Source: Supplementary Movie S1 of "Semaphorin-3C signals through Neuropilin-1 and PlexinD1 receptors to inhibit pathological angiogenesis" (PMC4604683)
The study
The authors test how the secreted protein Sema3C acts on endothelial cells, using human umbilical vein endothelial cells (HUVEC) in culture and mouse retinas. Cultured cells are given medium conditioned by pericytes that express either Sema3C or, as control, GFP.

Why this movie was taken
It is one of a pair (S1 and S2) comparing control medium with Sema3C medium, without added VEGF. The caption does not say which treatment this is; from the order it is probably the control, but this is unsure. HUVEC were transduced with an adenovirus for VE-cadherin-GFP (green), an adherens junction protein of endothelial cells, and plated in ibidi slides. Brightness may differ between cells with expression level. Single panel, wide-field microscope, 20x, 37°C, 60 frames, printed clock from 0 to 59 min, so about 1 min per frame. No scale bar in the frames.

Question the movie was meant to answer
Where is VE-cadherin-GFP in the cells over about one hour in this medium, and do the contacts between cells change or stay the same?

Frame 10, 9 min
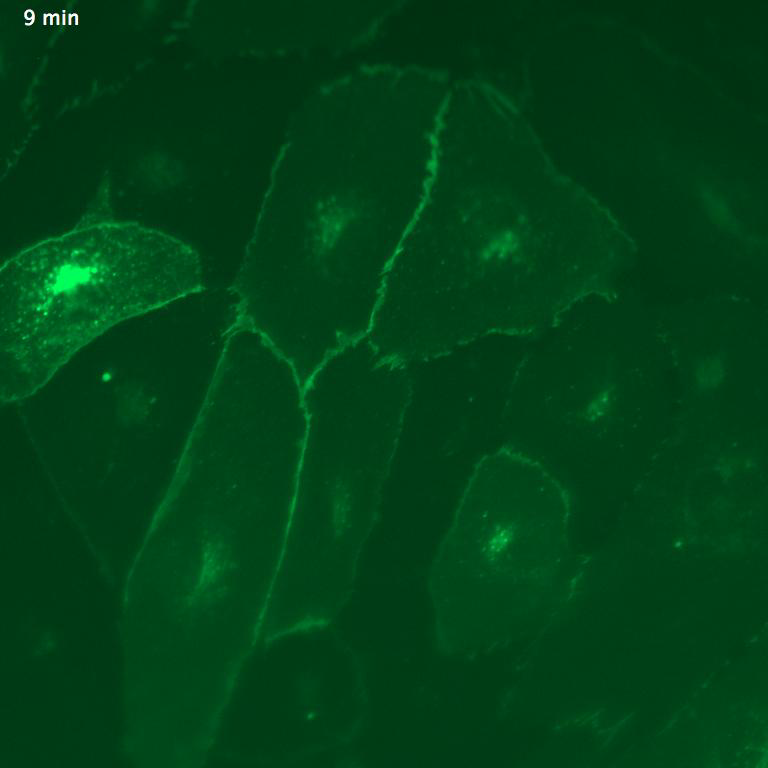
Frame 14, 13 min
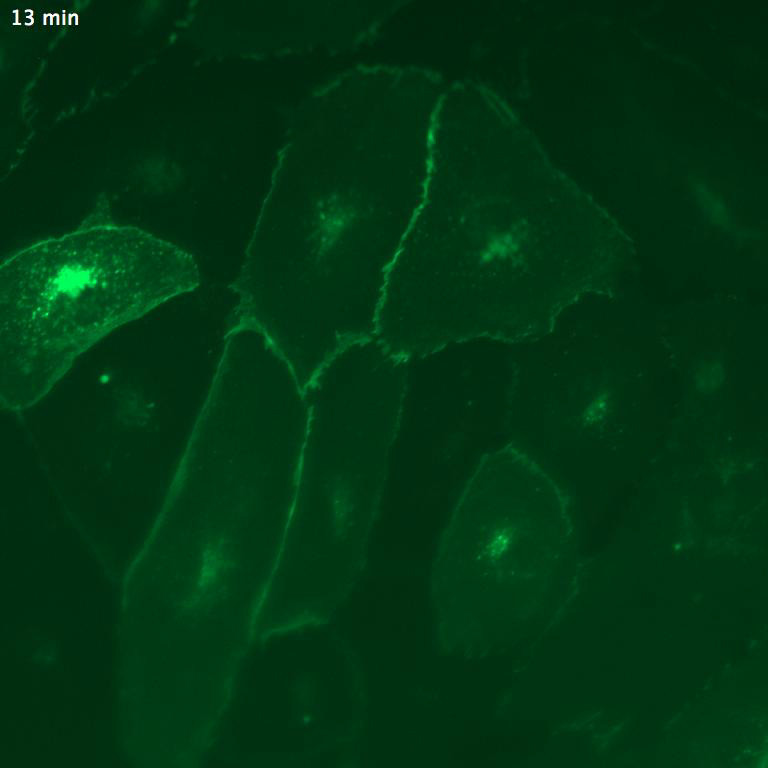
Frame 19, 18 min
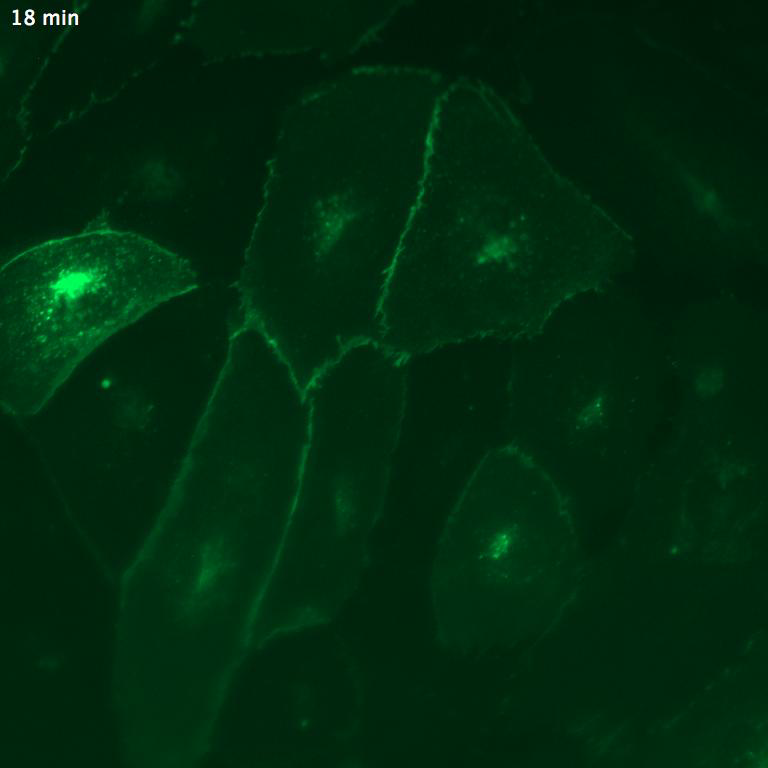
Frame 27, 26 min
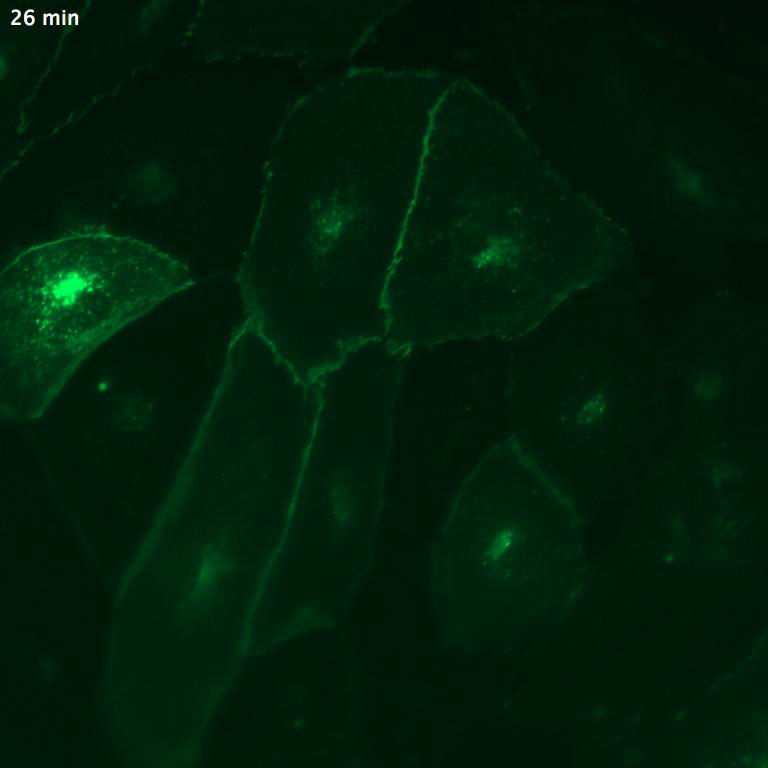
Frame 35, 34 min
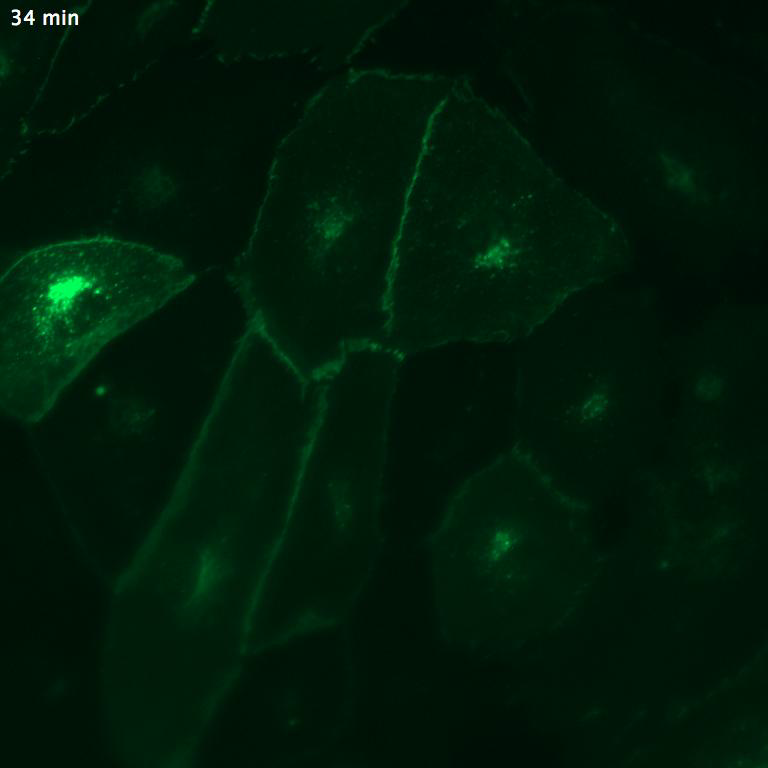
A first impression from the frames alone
Four-cell contact separates and re-forms, while the faint VE-cadherin strand changes its anchor point on the brightest cell. Seen: the tip and the corner draw apart from about 6 min. A faint VE-cadherin strand joins them for most of the hour, and they meet again at a point by 56-59 min. The strand's origin on the brightest cell also appears to move. It starts at the lower pointed tip until about 30 min, lies between the two lobes of the split tip at about 35-38 min, and starts at the upper corner of the blunt end at about 45-50 min. Established: in epithelia, four-cell vertices can exchange neighbours, and tricellular vertices can slide along edges. Inference: a sliding anchor fits a short border between the two dim cells better than a fixed tether, so the sequence resembles an exchange that forms, persists for about 40 min and then reverses.

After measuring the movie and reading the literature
Two cells part, then touch again elsewhere
In one spot of a control sheet of human vessel-lining cells, two cells lose contact for about 45 minutes while a faint line, probably the border between their two dim neighbours, moves along the space between them before they touch again at a different place.

This is one event in one field. The movie is the control for the Sema3C experiment: Figure 4E shows the same cells labelled 'Control'. At its left edge a very bright cell (A) meets a moderately bright one (B), with two dim cells above (D) and below (C).

The first reader's observation holds. A and B touch until about frame 7, then the valley between them widens from 14 to about 40 px by frames 25-29. A faint line joins them from about frame 10 to 53. It moves steadily from y 288 to 246, and the cells meet again at y 250-262 by frames 55-60. Its end on A shifts from lower tip, to notch, to upper lobe; its end on B moves the same way by a similar amount. Nearby perinuclear spots do not move up with it, so this is not drift.

What is the line? There is no membrane marker and the anchor was not tracked on the membrane, so true sliding is untested. Three measurements favour the border between C and D. In 11 of 11 early frames C is brighter than D across the line, more than at sites 26-30 px away. The space beneath the line is continuous with cell C in all 11 frames profiled, while the same profile finds the dark gap in the Sema3C movie. And both ends travel together. Against this, the two dim cells converge in brightness after about frame 28, so later frames do not separate a border from a fibre lying over cells. A fibre-like upper bridge does exist in frames 1-9 and breaks. I give the border about 75%.

A neighbour exchange that reverses is weaker, about 40%. The start has two bridges and not a clean four-cell point, no extended A-B border forms, and the new contact lies elsewhere. A's lower edge withdraws and its upper lobe extends, so the vertex may simply be carried along.

Lamellipodia-driven movement of endothelial borders is known, and vertex sliding is known in fly epithelium. The source paper does not describe the event in the passages read, and Supplementary Figure 3 shows only fixed cells and blots. One caution: by eye the Figure 4E control panel labelled 1 h matches the first frames of this movie, not the last, so it hides how much these control contacts move.

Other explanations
1. Retraction fibre or tether between A and B, fixed on the membrane while the tip reshapes (about 20%). For: such a bridge exists here (upper one, frames 1-9), with the same level on both sides and then a break; after about frame 28 the long-lived line also has nearly equal levels on both sides, so late frames alone cannot tell them apart. Against: early step in 11 of 11 frames, no gap beneath it, both ends travelling together. A fibre lying over C and D is not excluded.

2. Border without vertex sliding: C advances while A's lower edge withdraws and its upper lobe extends, so the vertex moves in space but not along the membrane (about half of the border reading). A's lower edge at y 286 withdraws from x 199 (frame 22) to 178 (frame 49); its upper lobe at y 242 extends from 152 to 188.

3. Overlap: C's lamella runs over or under D and the strand is its free edge (about 15%, overlapping with the border reading). Single-colour wide-field data cannot exclude it.

4. Drift, focus or display artefact (under 3%): landmarks do not move up with it and it is continuous over about 40 frames.

5. Sema3C effect (under 3%): Figure 4E and its caption identify S1 as control.

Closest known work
Nearest: PMC6119192 (opened by passages). Junction-based lamellipodia in zebrafish vessels oscillate (median 6 min), form a new junction in front and let endothelial cells move along each other with junctions intact. Same: endothelial borders advance along neighbours. Differs: in vivo, ratchet; no opening and return of a four-cell contact in the passages read.

PMC5738342 (opened by passages): HUVEC junctions remodel through junction-associated lamellipodia, large at cell poles; small gaps close quickly and the monolayer stays intact. Same: cell type and marker. Differs: no vertex tracking or neighbour exchange found.

PMC6037471 (opened by passages): vertices slide along cell peripheries in Drosophila intercalation. Same: proposed sliding. Differs: epithelium, progressive, many events.

PMC11500814, PMC8211246 (abstracts): stable fourfold vertices and delayed T1 in theory. PMC2845098 (abstract): dynamic discontinuous endothelial junctions.

Left as new: only this single example of an endothelial contact that opens, exposes a moving neighbour border and closes elsewhere. Not found in nine searches, which is a limited search.

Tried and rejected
Rejected: drift, noise or compression, strand across an empty gap. Withdrawn after the check: the late grey step (frames 21-52) as evidence, since comparison sites gave similar values and C and D converge; bowing as strong evidence. Unreliable and not used: first gap scan, fixed-threshold strand length, automatic gap width after frame 30. Not possible: tracking membrane points on A, numerical registration of Figure 4E, micrometre conversion (bars disagree).

